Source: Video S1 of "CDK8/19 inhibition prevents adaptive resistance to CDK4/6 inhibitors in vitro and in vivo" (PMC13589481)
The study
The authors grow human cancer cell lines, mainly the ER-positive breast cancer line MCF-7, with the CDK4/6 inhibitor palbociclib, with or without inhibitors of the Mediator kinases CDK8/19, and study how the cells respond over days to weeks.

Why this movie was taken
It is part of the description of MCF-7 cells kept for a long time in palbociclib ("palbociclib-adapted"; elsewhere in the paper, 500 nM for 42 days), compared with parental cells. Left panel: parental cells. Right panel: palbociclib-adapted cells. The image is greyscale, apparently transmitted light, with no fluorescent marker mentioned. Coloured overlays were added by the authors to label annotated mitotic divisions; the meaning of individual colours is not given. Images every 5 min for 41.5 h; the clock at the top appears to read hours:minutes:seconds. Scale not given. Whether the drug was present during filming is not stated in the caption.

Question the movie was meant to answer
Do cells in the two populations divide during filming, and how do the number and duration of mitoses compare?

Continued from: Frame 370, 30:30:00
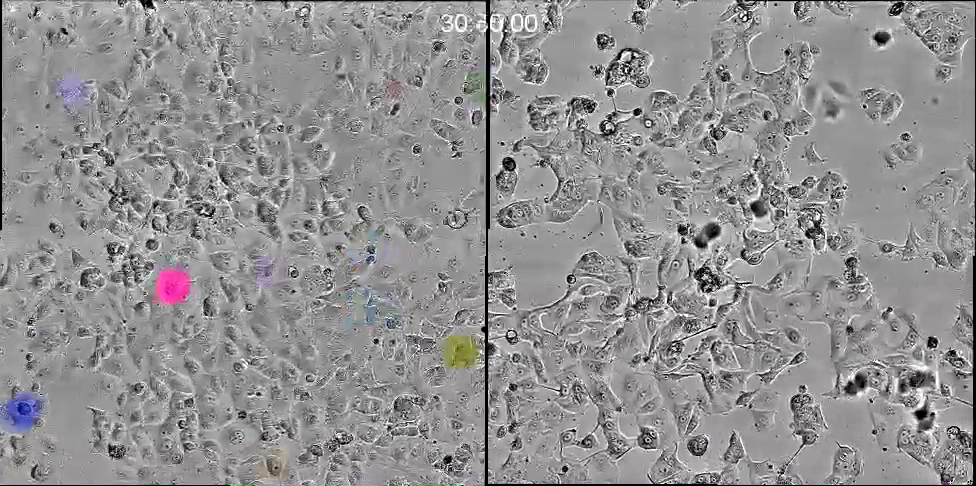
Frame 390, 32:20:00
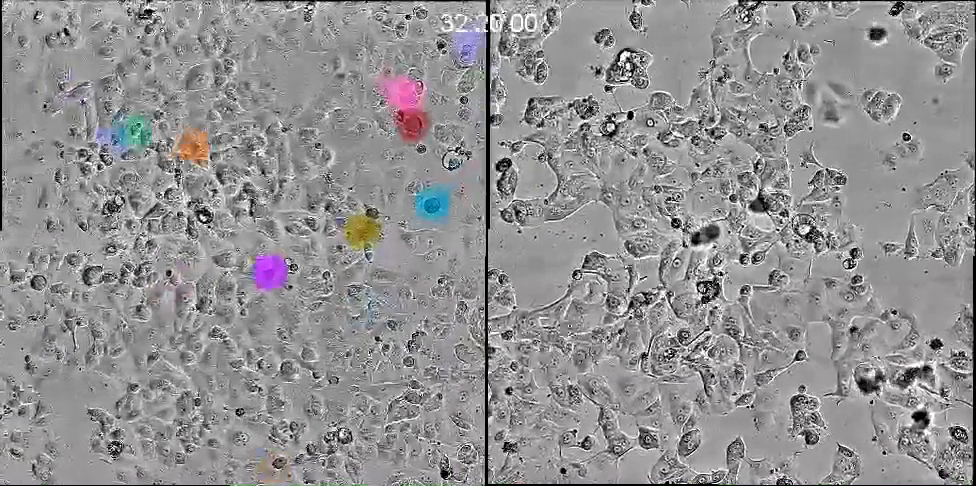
Parental cells continue to enter and leave mitosis, while the adapted culture still shows no marked division. Six or so parental marks clear and about seven new ones appear, leaving nine at 32:20. Nearly eight hours have passed since the last adapted entry, clearly the longest gap so far, which fits infrequent G1/S passage because the two fields began with similar cell numbers. The adapted cell that looked rounder at 30:30 remains a single oval cell with an apparent nucleus, so it was probably not entering mitosis then.

Two parental cells narrow the timing. One, round since about 29:05, is replaced by small compact bodies at about 30:50, probably daughters after roughly 105 minutes. Another, flat at 29:50, is a dark-centred sphere by about 30:10 and leaves small bodies at 31:35, about 85 minutes after rounding. A newly marked cell goes from flat at 31:00 to round by 31:25 and is still round at 32:20. Marks thus begin close to rounding, and many parental mitoses at this stage last more than an hour.

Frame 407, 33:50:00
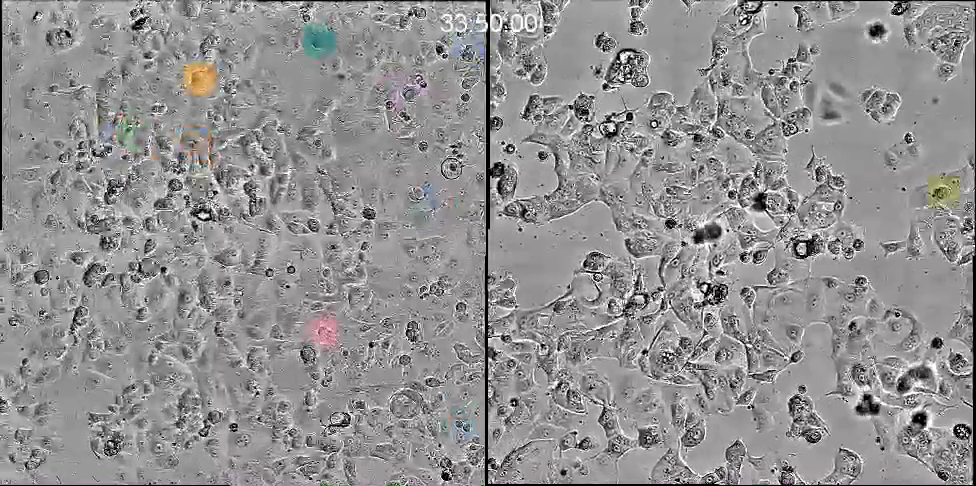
An adapted cell again approaches mitosis: a spread cell in the small island at the culture's far edge gains a mark around 33:20–33:30 and keeps it, without visible cleavage. Nearly nine hours separate it from the previous adapted mark (about 24:40), so adapted entry has become very sparse. This late, the cell probably passed G1/S during filming.

Among parental cells, mitotic exit outpaces entry. All nine marks clear and four appear, one lasting under an hour, leaving three. One clearing exposes two adjacent round bodies by 33:10, probably daughters.

Another parental cell, a rounded outline with a dark centre from about 31:25 until at least 32:40, leaves compact adjacent bodies at about 32:55. It therefore spent roughly 90 minutes from rounding to cleavage, with only the last step, anaphase and cytokinesis, fitting into 10–15 minutes.

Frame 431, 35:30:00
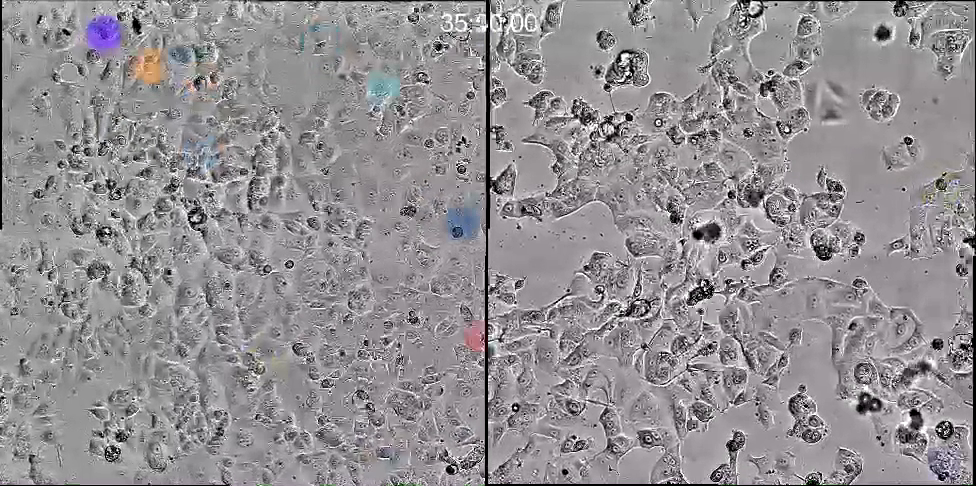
Parental cells return to entering mitosis faster than they leave it, and the adapted population supplies one exit and one probable new entry. Nine parental cells gain marks, one only faintly by the end, while six marks clear. Two of the new ones, first visible around 34:10, are gone by 35:10, so any mitosis they cover lasted under an hour. Another clearing, between 35:10 and 35:30, exposes small dark bodies crowded together, probably rounded daughters.

The adapted cell in the far-edge island loses its mark between 34:50 and 35:10, after roughly 80–110 minutes. That lies within the parental range and gives no sign of prolonged checkpoint arrest, though residual overlay hides whether it cleaved. A second adapted cell, near the lower corner, gains a faint mark only at the end. These two entries came about 2.5 h apart after a nine-hour gap, so adapted cycling is sparse and irregular rather than fading out. (The final clock looks closer to 35:50.)

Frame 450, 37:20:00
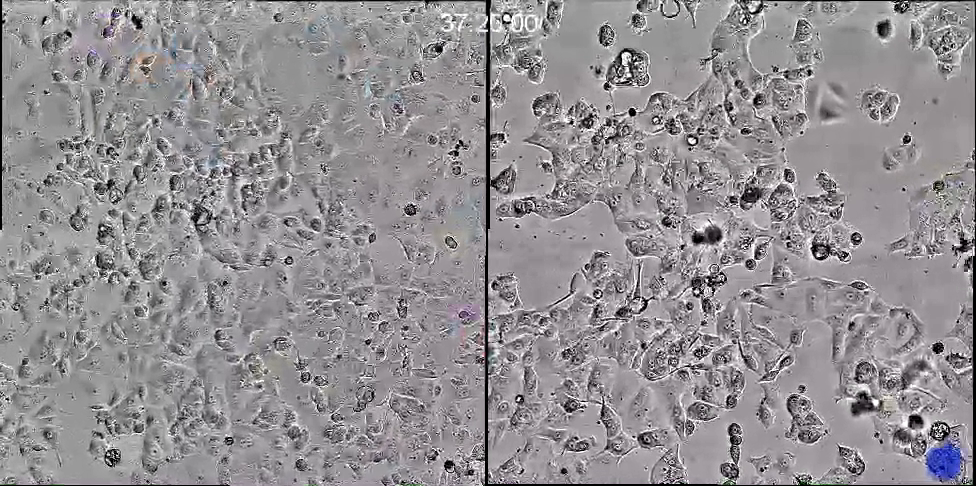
Mitotic exit now runs ahead of entry among parental cells: all six marks clear, and only one new mark appears, faintly, at the very end over a compact cell at the sheet's edge. One mark clears by about 36:10, four more between roughly 36:40 and 36:50, and the last between 37:10 and 37:20. Cells cycling independently should seldom exit so closely together, so coarse annotation may exaggerate the clustering, although a chance cohort is possible. One cleared mark exposes two compact, stacked bodies, probably daughters. Another parental cell, rounded and barely attached, drifts out from under its mark and becomes a tight pair by about 36:30, so it divides while almost free of the substrate. Rising density could also slow G1/S passage, but one lull cannot show that.

The adapted cell near the lower corner stays marked throughout, without visible rounding or cleavage. Its mark and the last parental mark both first appeared faintly near 35:50; the parental one lasted about 80–90 minutes, whereas the adapted one is still open at about 100. That gap is too small to imply checkpoint delay.

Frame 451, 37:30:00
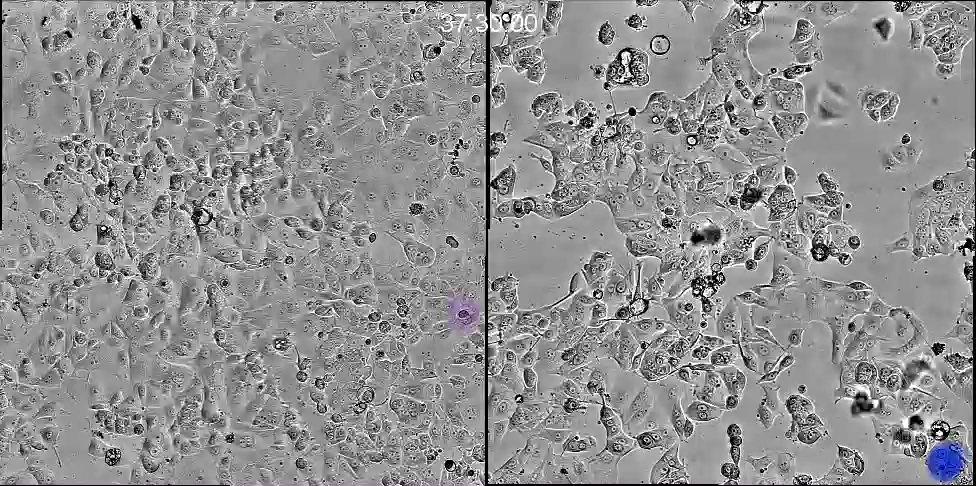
One parental cell now appears to be in or entering mitosis. The cell, at the sheet's edge next to the adapted panel, carries a clear though still translucent mark over a small, dark-outlined body. A faint tint was already there at 37:20, and the body was compact and rounded before any mark appeared, so it has probably already rounded for mitosis.

The adapted cell near the lower corner remains marked, now for about 105 minutes. That is still within the parental range, and the opaque mark hides whether it is aligning chromosomes or already dividing.

Nothing else visibly changes in these ten minutes. With the compression residue gone, no other tint persists, so the recent parental marks really have cleared. Many adapted cells now clearly show intact nuclei with one or more prominent nucleoli, so most remain in interphase, which fits infrequent mitotic entry but cannot distinguish G1 arrest from slow cycling.

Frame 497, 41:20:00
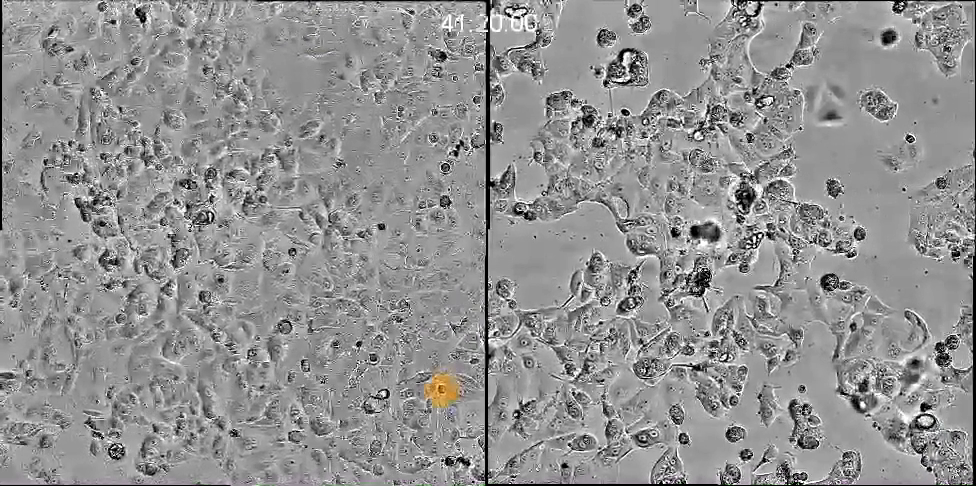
Parental cells are now entering mitosis much less often, and the adapted cells show no new marked entry. Only two parental cells gain marks in almost four hours, against six to nine in many earlier 90-minute intervals. Crowding is one candidate cause, because the sheet has by now closed most of its gaps; depleted medium could also reduce G1/S passage many hours upstream, and fewer annotations near the end of filming could look the same.

The parental edge cell divides: its mark clears at about 38:25, after roughly 70 minutes, exposing two compact bodies side by side. A second is marked for about an hour, and a third, marked from about 40:30, remains marked. The adapted corner cell clears at about 37:40, after roughly 110–115 minutes, exposing spread cells with visible nuclei rather than a compact pair, so cleavage is not confirmed. These times are close to earlier parental ones, giving no evidence of lasting checkpoint arrest.

The adapted islands keep drawing in, and the bare gaps between them widen, although most nuclei stay intact. One dark, granular rounded body drifts for hours without dividing, so it is probably a detached or dying cell.

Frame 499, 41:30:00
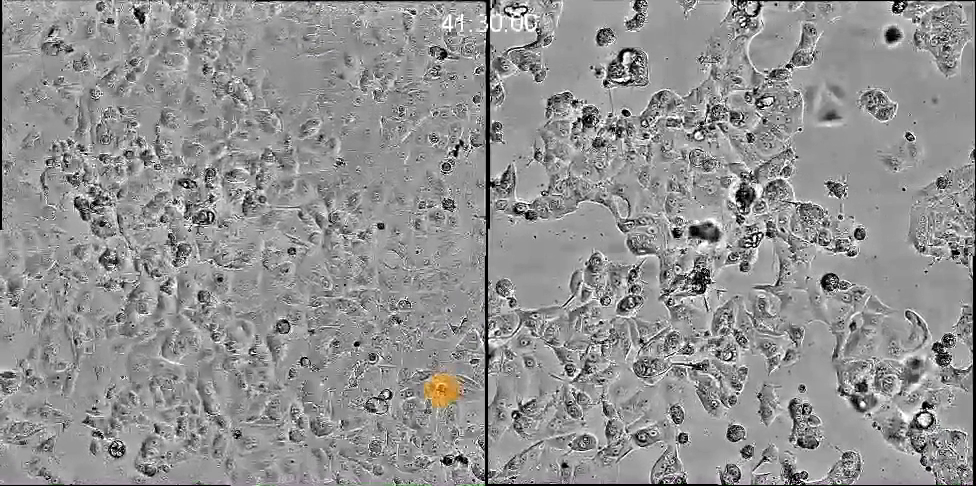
Neither population visibly completes a division in these last ten minutes. One parental cell stays marked, now for about an hour; it has been compact and sharply outlined since about 40:40, so the small ringed dark body beneath the overlay is probably the rounded mitotic cell. Filming ends before its outcome is known. No adapted cell is marked, and those in the spread islands keep nuclei with prominent nucleoli, so most remain in interphase. A small, loosely attached adapted cell changes from a rounded to a more jagged outline without cleaving, which could be blebbing or an attempt to re-spread.

Over the whole movie, both populations divide. The two kept pace at first, with about a dozen marks each in the first six hours, but after 18 h only four adapted cells gained marks against more than 60 parental ones. The fields began with similar cell numbers, so fewer adapted cells were probably passing G1/S per cell. Until 18 h, adapted marks were modestly longer, typically about 90 minutes against 65, although the ranges overlap and parental marks later lengthened to about 95. A modest early mitotic delay in adapted cells is therefore likely, not a lasting arrest. Adapted marks at 33–36 h suggest some cells passed G1/S during filming; whether they did so in palbociclib remains unknown.

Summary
MCF-7 cells commit to division when cyclin D–CDK4/6 phosphorylates RB and releases E2F. Palbociclib blocks this step, so adapted cells that cycle in the drug must restore or bypass RB inactivation. Both populations divided here, though most visible adapted cells kept interphase nuclei.

In the first six hours each population gained about a dozen marks, with a transient cluster of six adapted marks at 02:30. Until 18 h, parental and adapted cells gained roughly 46 and 32. Thereafter parental entry continued in waves, peaking at ten marked cells at 24:20, then fell sharply after about 36 h, perhaps from crowding, depleted medium or reduced annotation. Adapted entry nearly stopped: four new marks, near 21:45, 24:40, 33:25 and 35:45. Such late entries suggest some adapted cells passed G1/S during filming.

Marked cells usually became compact and round near the start of their mark, and many marks cleared onto two adjacent bodies, as at 04:10 in adapted cells and 25:20, 30:30 and 33:10 in parental cells. The parental sheet closed most of its gaps, while after about 18 h the adapted islands drew in and their larger bare gaps roughly doubled, to about 17% of the field.

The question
Both populations divide. The authors' marks number about 110 in parental and 36 in adapted cells. A rough count of the first frame gives the parental field only about a fifth more cells, so the threefold difference is probably a lower rate per adapted cell. It arises almost entirely after 18 h. The frames at 25:30 and 33:50 show the imbalance; 15:30 does not.

Duration is partly answered. Until 18 h, adapted marks lasted longer, typically about 90 minutes against 65 in parental cells; about a fifth of them, against one in twenty, reached two hours. After 18 h parental marks lengthened to about 95 minutes, and four adapted marks are too few to compare. Ranges overlap: some parental cells stayed round for two hours or more before dividing. Two parental marks of about 8 and 16 h, and the adapted mark from 24:40 to 29:00, probably outlasted mitosis. Marks may begin before rounding and hide anaphase, so these are marked times, not exact mitotic lengths. Drug exposure during filming is unknown.

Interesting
First, adapted division is front-loaded: about 32 marks before 18 h and four afterwards. Cells beyond G1/S at the start may have finished while few others entered S phase, perhaps after a drug or medium change; fewer late annotations could look the same. Confidence is high for the pattern of marks and low for the cause. FUCCI or a CDK2 sensor, filmed with and without palbociclib, would test it.

Second, many adapted cells look broad and flat with prominent nucleoli. In other work CDK4/6-inhibited cells arrest in G1 but keep growing [PMC10912267], so growth may continue here while division is held back, or a senescence-like state may coexist with cycling. Confidence is low to moderate because the scale is not given. Dry mass, phospho-RB, EdU and senescence markers in the same cells would help.

Third, the longer early adapted mitoses could reflect replication stress: after a long CDK4/6-inhibitor arrest, cells in other work replicate DNA incompletely and can missegregate chromosomes [PMC8922273]. One slow adapted cell left two bodies that stayed rounded for hours and drew together, which fits a faulty division or death. Confidence is moderate for the delay and low for the cause. Labelled chromatin with a DNA-damage marker would test it.

